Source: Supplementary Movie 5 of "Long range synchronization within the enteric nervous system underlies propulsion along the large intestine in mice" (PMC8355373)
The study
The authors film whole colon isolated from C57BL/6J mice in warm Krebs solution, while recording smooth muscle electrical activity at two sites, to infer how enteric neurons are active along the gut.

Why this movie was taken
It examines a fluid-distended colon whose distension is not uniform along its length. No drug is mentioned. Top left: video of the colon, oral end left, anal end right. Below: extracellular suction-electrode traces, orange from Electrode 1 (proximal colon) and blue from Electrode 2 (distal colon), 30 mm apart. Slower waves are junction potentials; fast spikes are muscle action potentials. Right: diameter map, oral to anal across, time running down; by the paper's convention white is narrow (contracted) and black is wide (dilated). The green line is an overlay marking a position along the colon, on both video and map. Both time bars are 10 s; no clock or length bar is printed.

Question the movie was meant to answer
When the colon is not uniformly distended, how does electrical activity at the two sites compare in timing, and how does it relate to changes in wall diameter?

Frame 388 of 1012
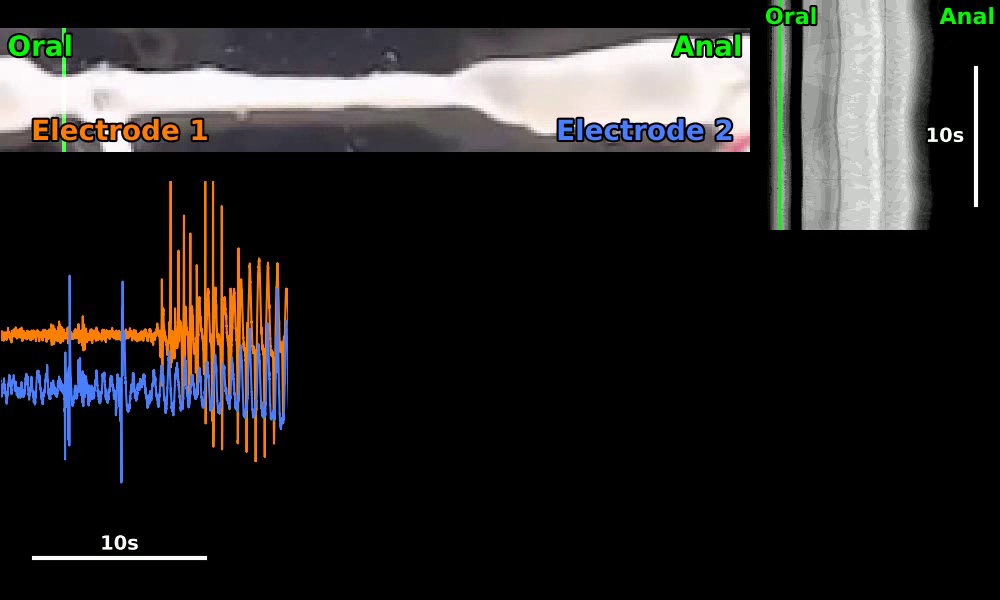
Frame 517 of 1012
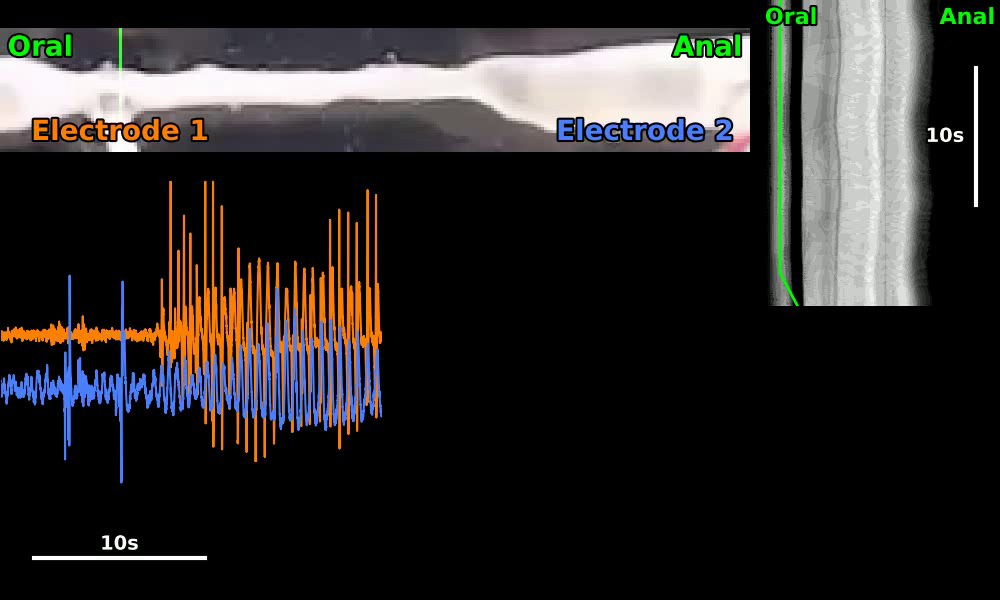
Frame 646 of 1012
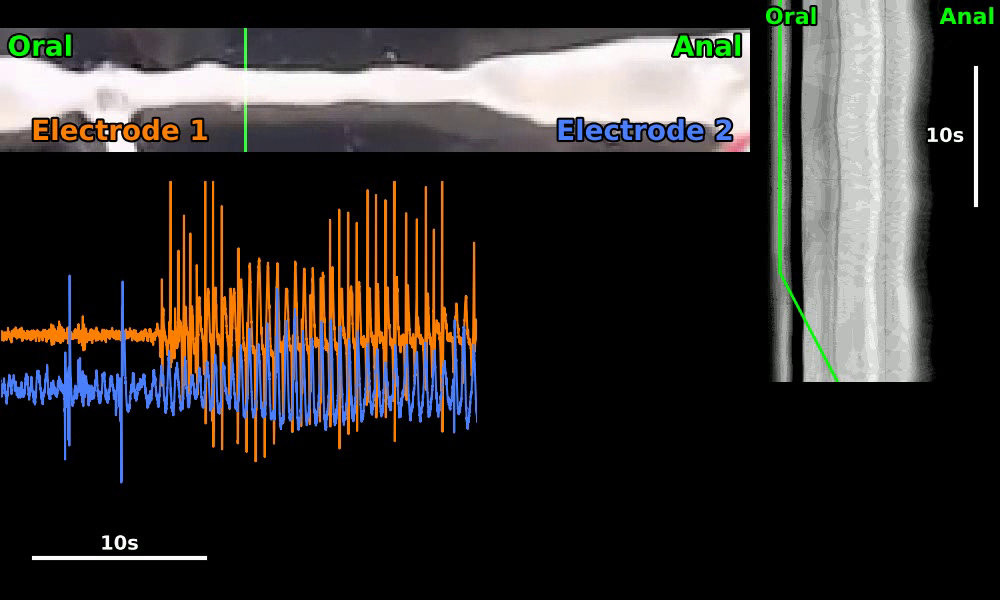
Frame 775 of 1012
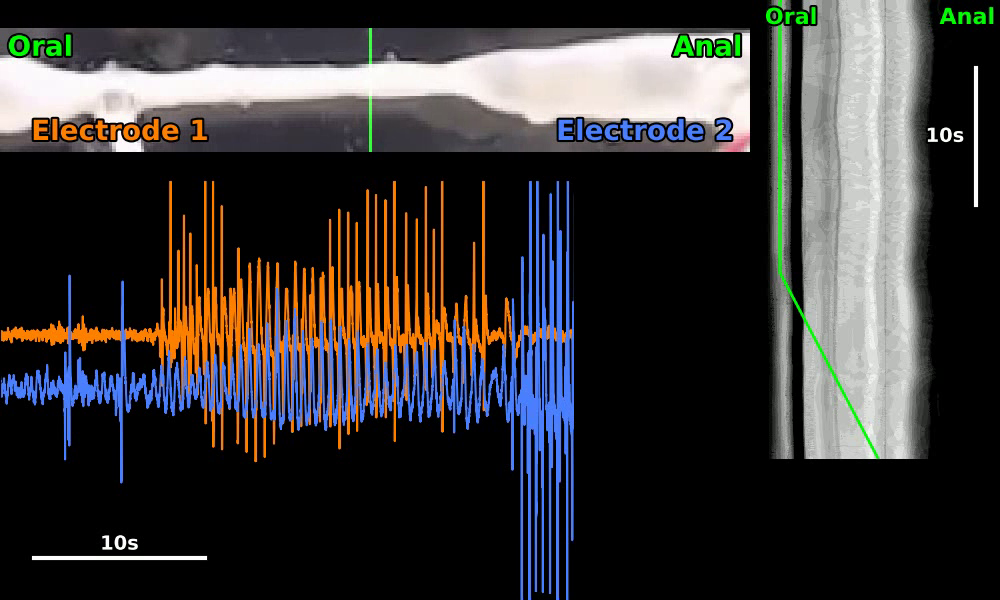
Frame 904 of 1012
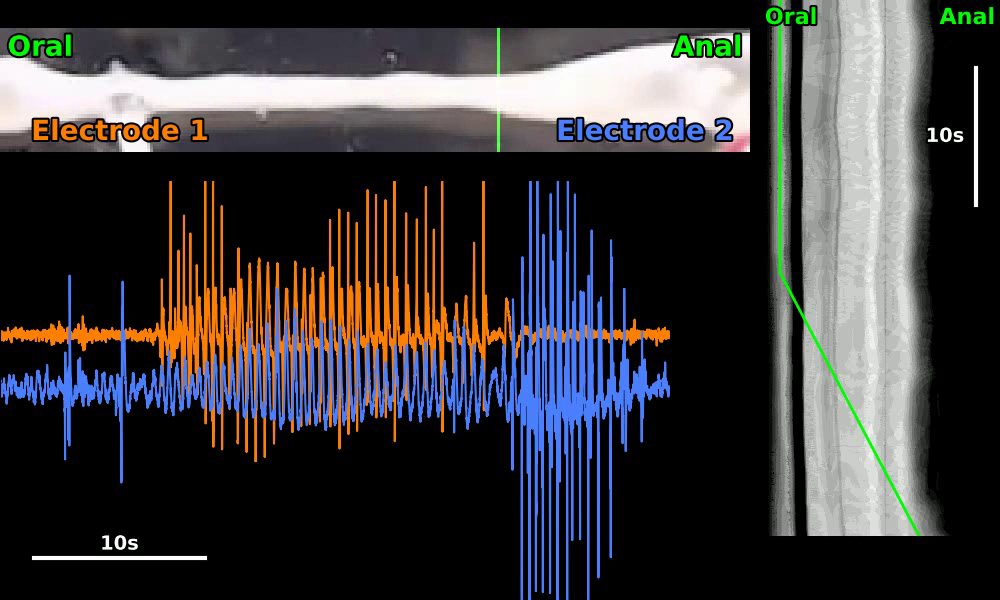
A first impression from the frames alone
Abrupt handover: proximal silence, distal widening and distal firing within about 3 s. Seen: the last tall proximal spike is near 27.8 s; the shoulder moves orally and the wall there widens between 27 and 28.5 s; the distal oscillation falters briefly and large distal spikes begin near 29.5 s. The distal muscle had oscillated for some 20 s without comparable spikes. Established: local distension can excite enteric reflex circuits. Inference: relaxation or fluid return at the shoulder may add the stretch that lifts distal muscle above threshold while proximal drive is withdrawn, so the mechanical event may be a trigger rather than a result. A circuit switch could also cause all three, and lost proximal contact remains possible.

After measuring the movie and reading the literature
Gut firing handover, but stretch is not trigger
In an isolated mouse colon, firing does pass abruptly from the upper to the lower recording site, but the nearby "widening" is in good part the gut sliding past a fixed point, and only one of three such widenings was followed by sustained distal firing.

The test that would settle the cause, imposing distal stretch or blocking inhibition during this event, cannot be run on the movie. What follows concerns timing in one event, with one further recording for comparison.

The first reader saw firing pass abruptly from proximal to distal colon, with the shoulder of the distal bulge widening just before, and suggested that stretch triggered distal firing.

The electrical handover is real. Proximal spikes come on nearly every ~0.5 s wave until 25.2 s, fail for two waves, return at 27.0 and 27.6 s, then end with a small potential at 28.9 s. The distal muscle oscillates below threshold, has one long interval (0.80 s against a mean of 0.53 s), then spikes from 29.3 s, full-size from 29.8 s. It occurs in 2 of 2 propulsive recordings with electrodes 30 mm apart; in Movie 3 proximal potentials end at 24.92 s and distal spikes start at 24.75 s, a slight overlap. Movie 7, without propulsion, shows none; Movies 4 and 6 end too early.

The widening is real at a fixed place in the picture but is not special. Shoulder width rises three times by about the same amount (37.5 to 50.5, 40.3 to 52.9, 39.8 to 52.6 pixels), and only 1 of 3 is followed by sustained distal firing. The second came while the distal muscle was already oscillating. The colon slides along its axis about every ten seconds, and translation makes up roughly half to two thirds of the third excursion and nearly all of the second.

Some measurements lean the other way. A few pixels of true widening do precede firing, an isolated distal spike fell on the first rise, distal waves grew during the second rise, and in Movie 3 the distal end fills before it fires. Strain at Electrode 2 could not be measured. Stretch is therefore not supported as a sufficient trigger, but may be permissive.

The source paper plots this recording in Supplementary Fig. 3, whose legend describes the motor complex passing Electrode 2, shows the same order in Figs 3 and 9b, and explains the delay by nitrergic descending inhibition, supported by L-NOARG. The nearest outside paper, on rabbit colon, already proposes a neuromechanical loop; stretch is known to promote motor complexes in mouse colon.

What remains is small: a lapse of about one cycle at both sites before the handover, in 1 of 2 events. The likeliest account is ordinary progression of a motor complex as inhibition ahead of it lifts; that switch is inferred, not shown.

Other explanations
1. Local stretch lifts distal muscle over threshold (first reader): ~10%. For: widening starts ~2.5 s before the first distal spike; distal waves grew during the second rise; an isolated spike fell on the first rise; in Movie 3 distal diameter at x=560 rises from ~50 px (16 s) to 60 px before firing. Against: 2 of 3 excursions were not followed by sustained firing; distal waves shrank in the third rise; Movie 3 was 57-58 px wide at 7-14 s without comparable firing; proximal spike loss first appeared at 26.0 s, before the widening, though spikes returned twice.
2. Common network lapse, both sites delaying about one cycle, then resuming distally: ~8%. For: intervals of 0.80 s and 1.31 s. Against: 1 of 2 handovers; in Movie 3 the largest late distal interval was ~0.6 s and the proximal site dropped no cycle.
3. Longitudinal pull by muscle or mounting moves tissue and triggers firing: ~5%. Against: the sliding recurs about every 10 s from the start, with 1 of 3 oral shifts followed by sustained distal firing.
4. Loss of proximal suction contact: ~2%. Against: failure through small potentials, similar baseline, same silence in Movie 3.

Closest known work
PMC8355373 (source, opened): same event, plotted in Suppl. Fig. 3; explains delayed distal spikes by descending inhibition; does not analyse shoulder motion.
PMC3997013 (opened by passages), nearest outside paper: rabbit distal colon neuromechanical loop; content moved by a contraction distends the next site and triggers reflexes in sequence, and distension was greater where propagating contractions began. The first reader's idea in general form is already there; it uses pressure-diameter maps in rabbit, not two-site muscle spikes in mouse.
PMC4021129 (opened by passages): mouse motor complexes are more frequent, faster and longer-travelling when the wall is stretched; no timing of local stretch against spikes.
PMC7418536 (opened by passages): ~2 Hz enteric firing in mouse motor complexes; not about handover.
PMC3796268 (search result only, not opened): recordings in nNOS knockout mice.
Left as new: only the shoulder-motion measurement and the one-cycle lapse, each from one recording.

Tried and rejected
Stretch as sufficient trigger: rejected, 2 of 3 excursions without sustained firing. Tracking the proximal 215-290 px contour and the dark smudge in the bulge: both jumped between frames and were not used. Duplicate-frame check: no repeats among kept frames. Proximal contact loss: not favoured, not excluded by trace thickness. Dropped cycle as a general sign of handover: absent in Movie 3. Strain at Electrode 2: not measurable, as labels cover the wall and the site is at the edge of the view.

